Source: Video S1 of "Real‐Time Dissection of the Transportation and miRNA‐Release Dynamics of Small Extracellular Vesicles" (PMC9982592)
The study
The authors label small extracellular vesicles (under 200 nm) from human oral cancer cells (CAL27) with quantum dots and track single particles in living human umbilical vein endothelial cells (HUVECs), to study how the recipient cells handle them.

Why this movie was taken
It belongs to the part on how the vesicles enter the cells. No inhibitor is mentioned for this movie. Red is quantum dots (QD 705) bound to the biotinylated vesicle membrane. Green is CellMask Green, which stains the endothelial cell's plasma membrane and also marks membrane compartments derived from it. Live imaging is by spinning-disk confocal; in the general protocol, cells receive vesicles for 10 min at 37 °C and are washed before filming. Single panel, two-colour overlay. White lines and coloured circles are drawn on the image; the caption does not explain them, but the outer line is probably the cell edge, the inner one probably the nucleus, and the circles probably mark followed particles. Frame interval and scale are not given for this movie.

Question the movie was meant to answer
How do the positions and movements of the red vesicles relate to the green-labelled membrane over time?

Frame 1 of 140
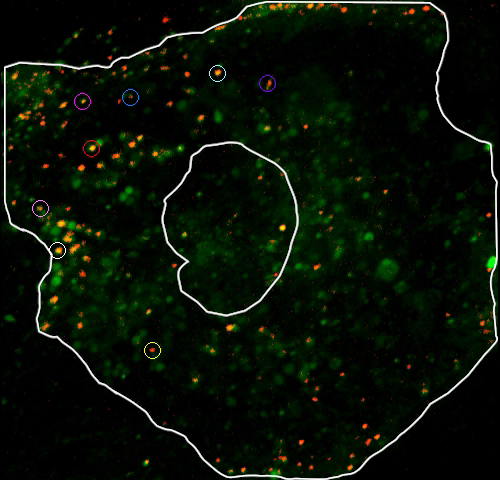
A human endothelial cell (HUVEC) is handling small vesicles shed by oral cancer cells. Vesicles of this kind usually bind the recipient's surface and enter by endocytosis, wrapped in a pocket of plasma membrane that pinches off as an endosome; motors can then carry it along the cytoskeleton. Because CellMask goes inward with that membrane, a vesicle's quantum dots moving together with a CellMask spot would suggest that both ride in one compartment, whereas separate movement would argue against it. The quantum dots report the vesicle membrane, not its RNA cargo.

Uptake is probably already under way, as expected after the 10-minute exposure: vesicle spots lie well inside the outline, between the cell edge and the probable nucleus, and many overlap CellMask puncta. They are densest in the cytoplasm on one side of the nucleus and along parts of the margin. The few over the nucleus probably lie above or below it. Other vesicles show little CellMask, perhaps because their surrounding membrane is too small or poorly labelled, while several larger, rounded CellMask compartments, probably endosomes, carry no detectable vesicle. One still frame cannot separate vesicles inside endosomes from those on the surface or merely overlapping; shared movement will be the stronger test.

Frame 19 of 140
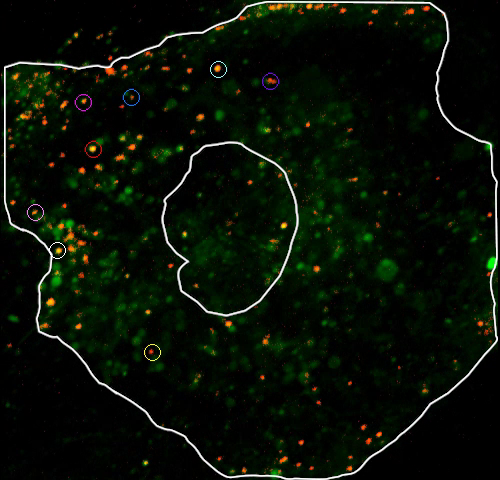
Over this interval the endothelial cell mostly holds its vesicles in place instead of carrying them across the cytoplasm. The followed particles wander only short distances, back and forth, as expected for endosomes tethered or caged by the cytoskeleton, or for vesicles still held at the surface. The clearest displacement is a vesicle beside the indented margin, which edges toward the cell border late in the interval, so not all movement is inward.

The shared-movement test gives modest support for common compartments: the vesicle in the cytoplasm between the nucleus and the crowded corner keeps its CellMask signal through every small shift, as does the one nearer the upper margin. Since neither travels far, this is persistence more than proof of co-transport. Just outside the nucleus, one quantum-dot spot fades while CellMask remains. That vesicle may have left the focal plane or its compartment, or its dots may have blinked; the fading does not show cargo release.

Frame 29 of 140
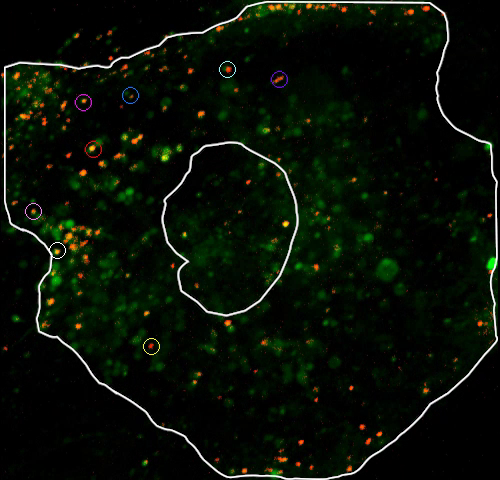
Most vesicles remain confined, but a few now make short, directed-looking shifts. The vesicle nearer the upper margin stays almost still and then, at the end, steps away from the crowded corner, roughly parallel to the cell edge. Its neighbour shifts the same way earlier, then wobbles in place as a stretched or paired spot. Such stop-and-go movement would fit brief motor runs along cytoskeletal tracks, though one step cannot exclude loosening of a tether.

The upper-margin vesicle and its CellMask both dim before the step, as they would if their compartment left best focus. During the step the CellMask spot moves the same way and trails the quantum dots by about half a step, as expected if the two colours are captured in turn. The overlap is therefore weaker because the compartment is moving and dim, and this step is early evidence of co-transport. The followed vesicle between nucleus and corner also keeps its CellMask.

Just outside the nucleus, a loose CellMask group becomes brighter and more compact, with quantum dots overlapping it. Endosomes may be clustering or fusing there, or moving into focus.

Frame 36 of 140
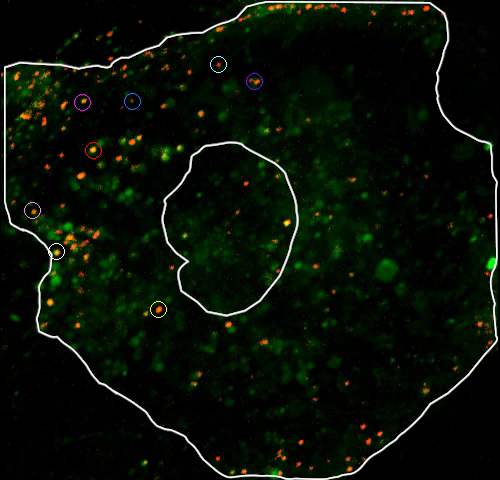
A few vesicles are now being carried across the endothelial cell while most stay confined. The clearest is the followed vesicle in the cytoplasm beyond the nucleus from the crowded corner: it starts slowly, then moves steadily in one direction through the second half of the interval, closing roughly half its distance to the probable nucleus and ending beside a nearly stationary vesicle. Such persistence is hard to explain by loose tethering and probably reflects motor transport on a microtubule, perhaps by dynein, which typically carries endosomes inward. It has little distinct CellMask spot during the run, so the compartment carrying it remains unproven.

Near the upper margin, the stretched or paired spot moves stepwise back toward the crowded corner, with pauses, reversing its earlier direction; opposing motors could cause this. Its neighbour shifts that way too, then toward the edge. Its CellMask at first follows it back, then both signals fade midway, which favours the compartment leaving focus over the vesicle leaving its compartment. The quantum dots partly recover by the end, but the CellMask is still weak. The CellMask-positive vesicle between nucleus and corner keeps its label but hardly travels.

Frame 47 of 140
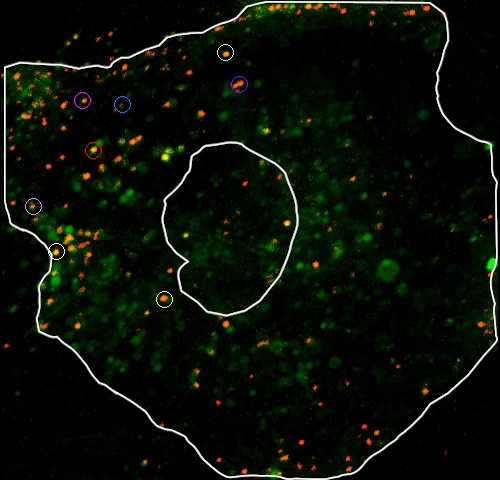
The endothelial cell is moving its vesicles in different directions at once, so their traffic is not a single inward stream. The vesicle that ran toward the probable nucleus continues inward more slowly, leaves its stationary neighbour behind and nearly stalls just short of the nuclear outline. It may be reaching crowded perinuclear cytoplasm, or its motor may be pausing.

The stretched or paired spot first edges away from the crowded corner, then turns and moves back toward it in the second half. This new reversal strengthens the case for opposing motors, probably kinesin and dynein on microtubules, though particle size hides the track itself.

The vesicle nearer the upper margin is the best case of shared movement so far. It shifts toward the cell edge over several of its own diameters, then holds, and a CellMask spot shifts along the same path with it while both signals brighten. A labelled compartment, probably an endosome, is therefore likely to be carrying it, and its earlier dimming was probably focus. The CellMask-positive vesicle between nucleus and corner remains anchored, so lasting overlap occurs in both moving and resting vesicles.

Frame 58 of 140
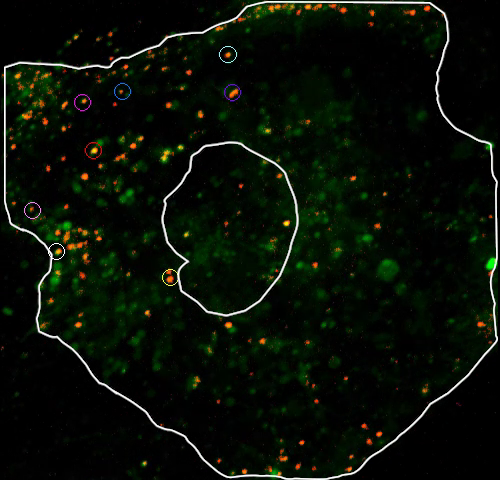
The inward-running vesicle was paused, not finished: the endothelial cell holds it almost still just short of the probable nucleus, then carries it along the nuclear border, fastest at the end, until it lies beside a stationary vesicle near the nuclear notch. Stop-and-go runs like this fit intermittent motor engagement. If the centrosome sits near that notch, dynein could deliver both vesicles there, but that is a guess. The two remain resolvable, so they have met without shown fusion, and the mover still lacks a distinct CellMask spot.

Traffic also runs outward. Below the upper margin on the crowded side, a dim vesicle moves toward the edge with a weak CellMask signal on it. A close neighbour with little CellMask first stays behind, so the two were not locked in one compartment. The stretched or paired spot jumps toward the crowded corner early, then holds.

The anchored vesicle keeps its CellMask. The CellMask group outside the nucleus flickers but stays compact and far brighter than at the start, with quantum dots still over it. This favours a lasting gathering of vesicle-bearing endosomes, or a lasting move into focus, over brief clustering.

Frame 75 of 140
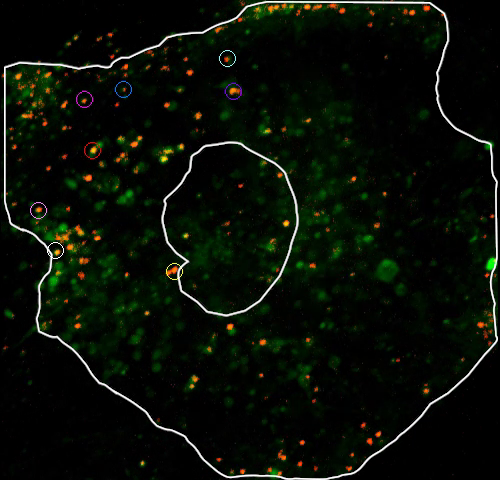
The two vesicles that met near the nuclear notch stay together through this interval, so the long inward run has probably ended in a holding area. They change places relative to each other: nearly merged early on, they separate again with one now on the notch side, then hardly move. Close docking, a shared tether or two endosomes on one track could produce this. Because they resolve again, the brief merging was not fusion, though identities are uncertain while they overlap.

The stretched spot near the upper margin dips toward the nucleus, lengthens, then returns and becomes compact. Two linked vesicles, or one elongated compartment pulled by opposing motors, would behave this way.

Near the crowded side's edge, a vesicle steps inward early, then pauses, another brief run. The dim vesicle that had headed outward now only wobbles and fades.

The anchored vesicle keeps its CellMask without travelling. The vesicle nearest the upper margin makes only small moves until it turns inward and dims at the end; its CellMask stays with it, slightly behind, so the shared compartment persists between runs.

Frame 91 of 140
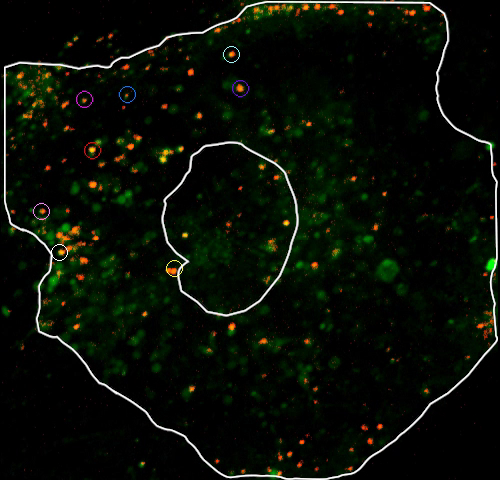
The endothelial cell now reverses several short runs near its upper margin. The dim vesicle on the crowded side, which had headed outward and then stalled, holds still before moving inward in the second half, with a weak CellMask spot beside and beneath it throughout. The vesicle nearest the margin does the opposite: it shifts inward early and dims, lingers, then steps toward the edge and brightens. Its CellMask makes the outward step too, trailing slightly, so the labelled compartment and the vesicle reverse together. Changing engagement of kinesin and dynein could explain both reversals; vesicles carrying purified dynein and kinesin alone pause and reverse in this way (PMC10662051).

The stretched spot moves away from the crowded corner, mostly mid-interval. It changes orientation, briefly looks double, and ends compact, which favours two linked vesicles over one elongated compartment, without proving it.

At the indented margin, two neighbouring vesicles make small late steps inward, perhaps through local membrane or cortex movement, and the one nearer the edge keeps its CellMask overlap. The anchored vesicle also keeps its CellMask, and the pair at the nuclear notch stays put, consistent with a holding area.

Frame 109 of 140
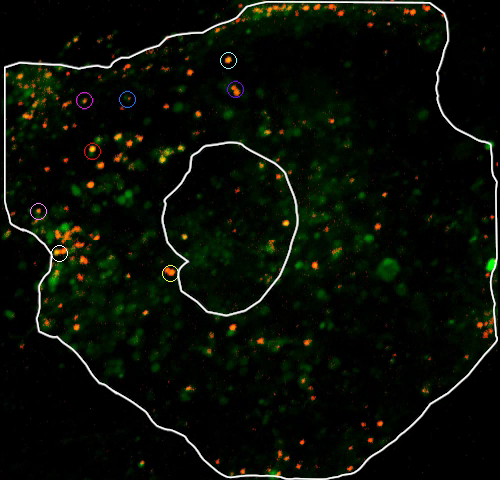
The endothelial cell keeps most vesicles within small territories, but near the upper margin short-range motion continues to reverse. The vesicle closest to that margin, which had just stepped outward, now moves inward in small stages, mainly through the first two-thirds of the interval, and ends brighter. Its CellMask moves inward with it, so one labelled compartment probably carries it in both directions. The dim vesicle on the crowded side continues inward early, then mostly holds, beside its own faint CellMask spot. Changing motor engagement or pulling on a flexible tether could produce such runs.

The stretched spot shifts back toward the crowded corner late and opens into two adjoining spots. Recurrent splitting without separation strengthens the case for linked vesicles, perhaps in one compartment or joined endosomes, though a lobed single compartment is still possible.

At the indented margin, a second vesicle comes up beside the CellMask-positive one near the edge at the end; they touch without shown fusion. The pair at the nuclear notch makes at most a small early step away from the nuclear border and stays together, still consistent with a holding area. The anchored vesicle keeps its CellMask overlap but hardly travels.

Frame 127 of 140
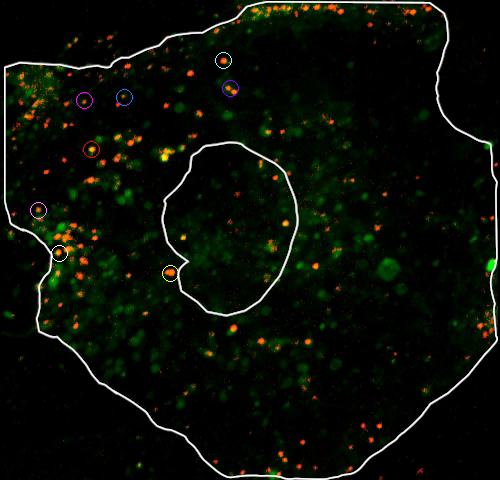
Most vesicles remain caged, but the endothelial cell moves two near the upper margin toward the crowded corner, at different times. The stretched spot goes first, in a short step around mid-interval, then holds as two resolved spots. The pair rotates and briefly closes up, yet stays together through the step, which further favours two linked vesicles carried on one compartment or on joined endosomes. Its neighbour nearest the margin stays almost still until the end, then steps the same way. Separate timing argues against whole-cell drift and fits independent motor runs.

That last step coincides with weaker CellMask overlap, but the CellMask spot lies about halfway back toward the vesicle's previous place, as in its earlier steps. This is what a shared compartment looks like when CellMask is captured just before the quantum dots, so the vesicle has probably not left labelled membrane.

The CellMask group outside the nucleus, compact and vesicle-bearing since early in the movie, brightens further in the final frame, perhaps as more endosomes gather or through focus. The anchored vesicle keeps its CellMask, and the notch pair stays put.

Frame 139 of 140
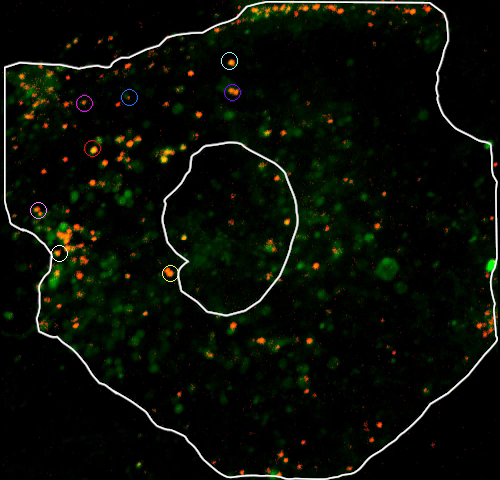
The endothelial cell ends the movie still mixing short, reversible runs with long holding. The vesicle nearest the upper margin undoes its last step early, then mostly holds, with its CellMask again directly over it. The weaker overlap during that step was therefore the lag between the two captures, and the compartment returned with its vesicle. The linked pair below it stays together, closing up at the end.

Inside the indented margin, several vesicles draw into a tighter cluster early and remain there, perhaps as their endosomes are gathered or tethered. A nearby vesicle spot lengthens, then resolves into two, either a separating pair or a second vesicle coming alongside. Neither change shows fusion or fission.

The CellMask group outside the nucleus stays compact and bright with its quantum dots, dimming only in the last frames, while the notch pair stays put. The anchored vesicle keeps its CellMask to the end. Stable association is well supported, and so is co-transport over short runs; a long run inside a CellMask-labelled compartment is not shown.

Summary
A HUVEC that has taken up tumour-cell vesicles holds most of them in small territories and moves a few in short, stop-and-go runs. Frame interval is unknown, so times are frame numbers; about every sixth frame repeats the one before. From frame 1, quantum-dot-labelled vesicles lie well inside the cell outline, many over CellMask puncta, consistent with endocytosis before filming, though surface vesicles cannot be excluded. Of the vesicle spots that can be followed for long, about four-fifths stay within one circle radius. The longest followed run begins slowly, becomes steady by frame 36, nearly stalls by frame 47, then continues along the nuclear border to the notch by frame 58. That vesicle stays there, beside another, to frame 139. Near the upper margin, vesicles reverse repeatedly: one moves toward the edge by frame 58 and inward by frame 109, while a stretched or paired spot shifts toward the crowded corner, with back-steps. Just outside the nucleus, a loose CellMask group becomes compact and quantum-dot-positive around frame 29 and remains so. Kinesin and dynein on microtubules probably drive the runs, with tethering or crowding causing the pauses; neither motors nor tracks are labelled. No fusion, fission or cargo release is shown.

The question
Largely, for short runs. Many vesicles overlap CellMask-labelled membrane, and one between the nucleus and crowded corner keeps its overlap from frame 1 to 139 while hardly moving. The vesicle nearest the upper margin moves with its CellMask: over its steps the CellMask spot lies about halfway between the vesicle's present and previous positions (0.51 of the step, 95% range 0.43–0.60), as expected for one compartment whose CellMask image is taken just before the quantum dots. Its shift toward the edge in frames 37–45 is a clear example, and its weaker overlap in frames 28–29 and 127 is mainly this lag, with dimming in frames 28–36. The dim vesicle on the crowded side shows the same pattern less precisely. This fits the authors' title of coincident movement and supports transport inside a labelled compartment, probably an endosome. It does not hold for every vesicle: the longest runner, frames 19–58, has no distinct CellMask spot. The entry step itself is not seen: no vesicle is caught binding and being enclosed by plasma membrane.

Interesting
First, the inward runner stops beside another vesicle at the nuclear notch and stays through frame 139. The notch could mark a centrosomal holding area. The stop is clear; the cause is a guess. Centrosome and microtubule labels, lysosome markers and dynein inhibition would test it.

Second, the stretched spot near the upper margin opens and closes but travels as a unit, with two lobes in frames 109 and 139. Two vesicles may share one compartment or joined endosomes. Confidence is moderate. Vesicles carrying two different dyes, with super-resolution or correlative electron microscopy, could distinguish these from a single lobed compartment.

Third, a large rounded CellMask compartment between the nucleus and the cell border opposite the crowded side persists with no detectable vesicle (frames 1–139). It could be a macropinosome or vacuole separate from vesicle traffic. Its persistence is clear; its identity is uncertain. Dextran uptake with Rab5, Rab7 and LAMP1 markers would help, with z-stacks to check for vesicles outside the focal plane.

